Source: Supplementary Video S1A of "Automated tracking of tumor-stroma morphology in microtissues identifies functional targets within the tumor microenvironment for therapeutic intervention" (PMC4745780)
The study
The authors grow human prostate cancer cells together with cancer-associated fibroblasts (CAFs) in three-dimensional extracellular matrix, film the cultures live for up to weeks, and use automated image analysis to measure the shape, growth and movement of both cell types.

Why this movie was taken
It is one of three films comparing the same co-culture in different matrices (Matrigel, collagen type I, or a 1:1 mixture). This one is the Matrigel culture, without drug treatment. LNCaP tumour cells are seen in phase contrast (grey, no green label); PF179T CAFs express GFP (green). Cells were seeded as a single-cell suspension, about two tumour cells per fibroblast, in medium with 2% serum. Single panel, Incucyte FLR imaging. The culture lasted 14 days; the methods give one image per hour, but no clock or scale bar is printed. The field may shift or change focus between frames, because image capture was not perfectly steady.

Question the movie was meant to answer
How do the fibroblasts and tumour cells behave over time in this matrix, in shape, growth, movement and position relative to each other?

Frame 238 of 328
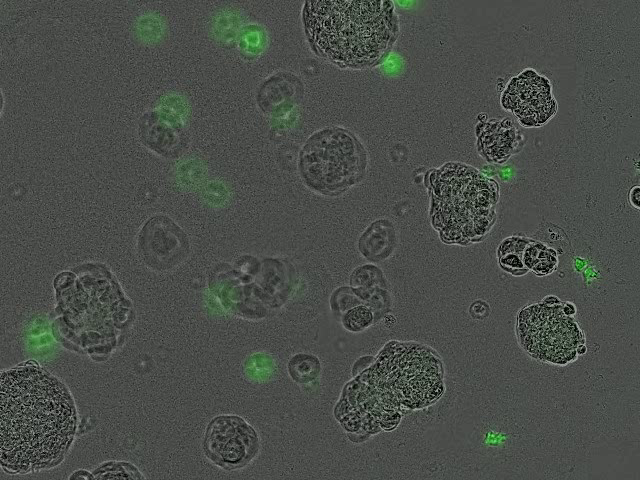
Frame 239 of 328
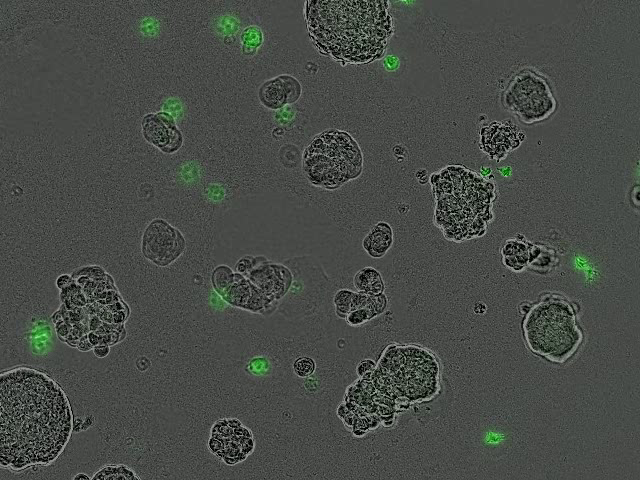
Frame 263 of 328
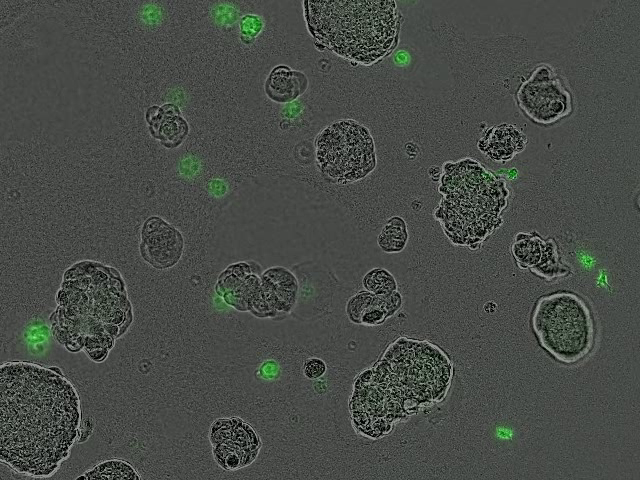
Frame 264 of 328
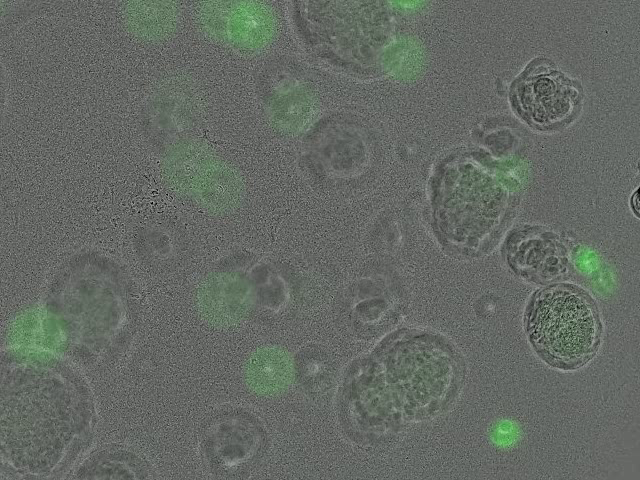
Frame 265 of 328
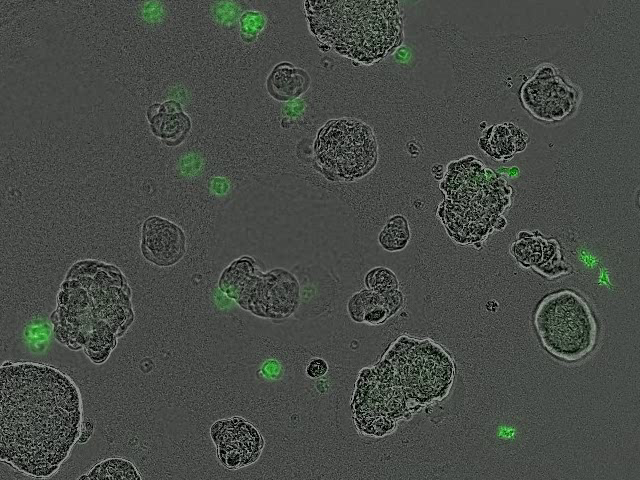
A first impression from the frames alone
A dense body sits inside a bright-rimmed pocket of a tumour cluster, then is no longer seen when a bridge forms. Seen: a distinct elongated body joins the small chain before 208; from about 215-318 a dark granular oval appears at or within the cluster, often enclosed by a bright curved rim, and changes orientation. At 328 it is no longer distinct, while a small cellular bridge joins the lower mass. Inference: it could be a cell-in-cell structure, a retained dying cell, or a cell overlapping at another depth. The dense body may have been extruded into the bridge, but the continuity is unproven. The notes mention its position, not its long enclosure.

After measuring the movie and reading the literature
Apparent cell-in-cell began as a separate neighbour
In one tumour cluster, a dark oval that looks enclosed began as a separate tumour cell or pair at another depth and moved onto the cluster's edge; the movie cannot show whether it was ever inside the cluster, and it is still visible when a bridge to a larger mass starts at its rim.

The decisive test cannot be run: a z-stack with a membrane label. The substitutes available in this movie do not settle where the oval lies in depth while it looks enclosed. This is one body in one cluster.

The oval is real, but its history differs from the first account. From about frame 75 an unlabelled tumour cell, later a doublet, lies beside a green fibroblast below the small chain of tumour cells. It is often blurred when the chain is sharp. From about 167 it touches the chain. It is still an outside bump at 208-233, straddles the edge near 240, and appears within the projected outline only from about 253-265 to 318. Enclosure from 215 is therefore wrong.

Accidental focus changes give a crude depth test. At 166 and 215 the upper lobe loses edge contrast (-0.63 and -0.35; null sd 0.17 and 0.12) while the oval keeps its own. At 208-252 oval and host respond in opposite directions to a distant focus proxy (rho +0.35 and -0.57). Against this, at 238 the oval loses more edge contrast than its surroundings, and 290 and 320 show nothing selective. At 265-318 oval and cluster brightness are unrelated (rho 0.02 and 0.00), but the control was also weak (0.34), so that result is uninformative. An offset before and during docking is supported; its persistence is inferred.

The oval does not vanish before the bridge forms. At 320 and 321 it is still rimmed, and the link to the lower mass starts at its rim. Its outline is lost between 321 and 322, as focus and cluster shape change. A patch remains at the bridge to 328, but whether it is the same cell is unproven. Extrusion is neither needed nor excluded.

I put a neighbour overlapping or lying on the cluster's surface at about 65%, enclosure among several cells at 18%, true cell-in-cell at 9% and a dying cell at 8%. Entosis needs one host cell around the guest; here the surrounding object is multicellular and no membrane or nucleus is resolved. A bright rim is also expected from the phase halo (established knowledge).

The paper does not describe the event in the text, Figs 2-4 or Supplementary Figs S1, S2E-F, S5 and S6 that I examined; its Video S1A still confirms this field. The nearest opened work shows melanoma and breast aggregates joining through bridging cells in Matrigel; fibroblast scaffolding is also known. No repeat was seen in 3 movies, none known to be pure Matrigel and none searched exhaustively. Interest is low.

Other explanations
(1) Enclosure among several cluster cells, inside none: about 18%. Fits every frame at 265-318; nothing here excludes it.
(2) True cell-in-cell (entosis or cannibalism): about 9%. For: oval, rimmed, within the outline. Against: the object around it is a multicellular cluster, no host membrane or crescent nucleus is resolved, phase halo also gives rims, and it arrived from another depth.
(3) Retained dying cell: about 8%. For: dark and dense; Supplementary Fig. S6 shows some caspase signal in LNCaP cultures. Against: intact for about 150 frames with no fragments seen. No death marker in this movie.
(4) Extrusion into the bridge: not needed, not excluded. The body already lay at the facing edge and the bridge starts at its rim, but its loss of outline at 321-322 coincides with a change in focus and cluster shape.

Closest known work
Nearest opened: PMC5338862: in Matrigel a facilitator cell attached to a small melanoma aggregate contacts a larger one, a cable forms and they join; also reported for breast lines. Same: a cell on the facing edge lies where a bridge forms between aggregates. Different: cell type, 3D reconstruction, and contraction shown there but not here. Left as new: at most one LNCaP example, without proof of mechanism.
PMC6590889 (opened): fibroblasts scaffold breast cancer aggregation and aggregates envelop them. Same: fibroblast between tumour cells that join. Different: tumour and fibroblast types; fibroblast loss was not the topic of the passages read.
PMC5505699, PMC10907354 (abstracts only): entosis, one cell inside another; not shown here. PMC8325834 (abstract only): engulfment of leukocytes. Search for LNCaP cell-in-cell in 3D gave no direct match.

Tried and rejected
Brightness anticorrelation as a depth test for 265-318: null, and weakly sensitive by its own control. Registered edge energy: clear at 166 and 215, against the reading at 238, silent at 290 and 320. Host-patch sharpness: not discriminating at 166 and 215. Green as CAF identity: rejected; the tint after about 302 (about 6 grey levels; upper lobe 2-3; lower mass 13) sits in coarse colour-compression blocks and may be bleed or autofluorescence. After 321 the tracked position was placed on the green patch, so it cannot prove continuity. Bright inclusions in s004 are not a repeat.

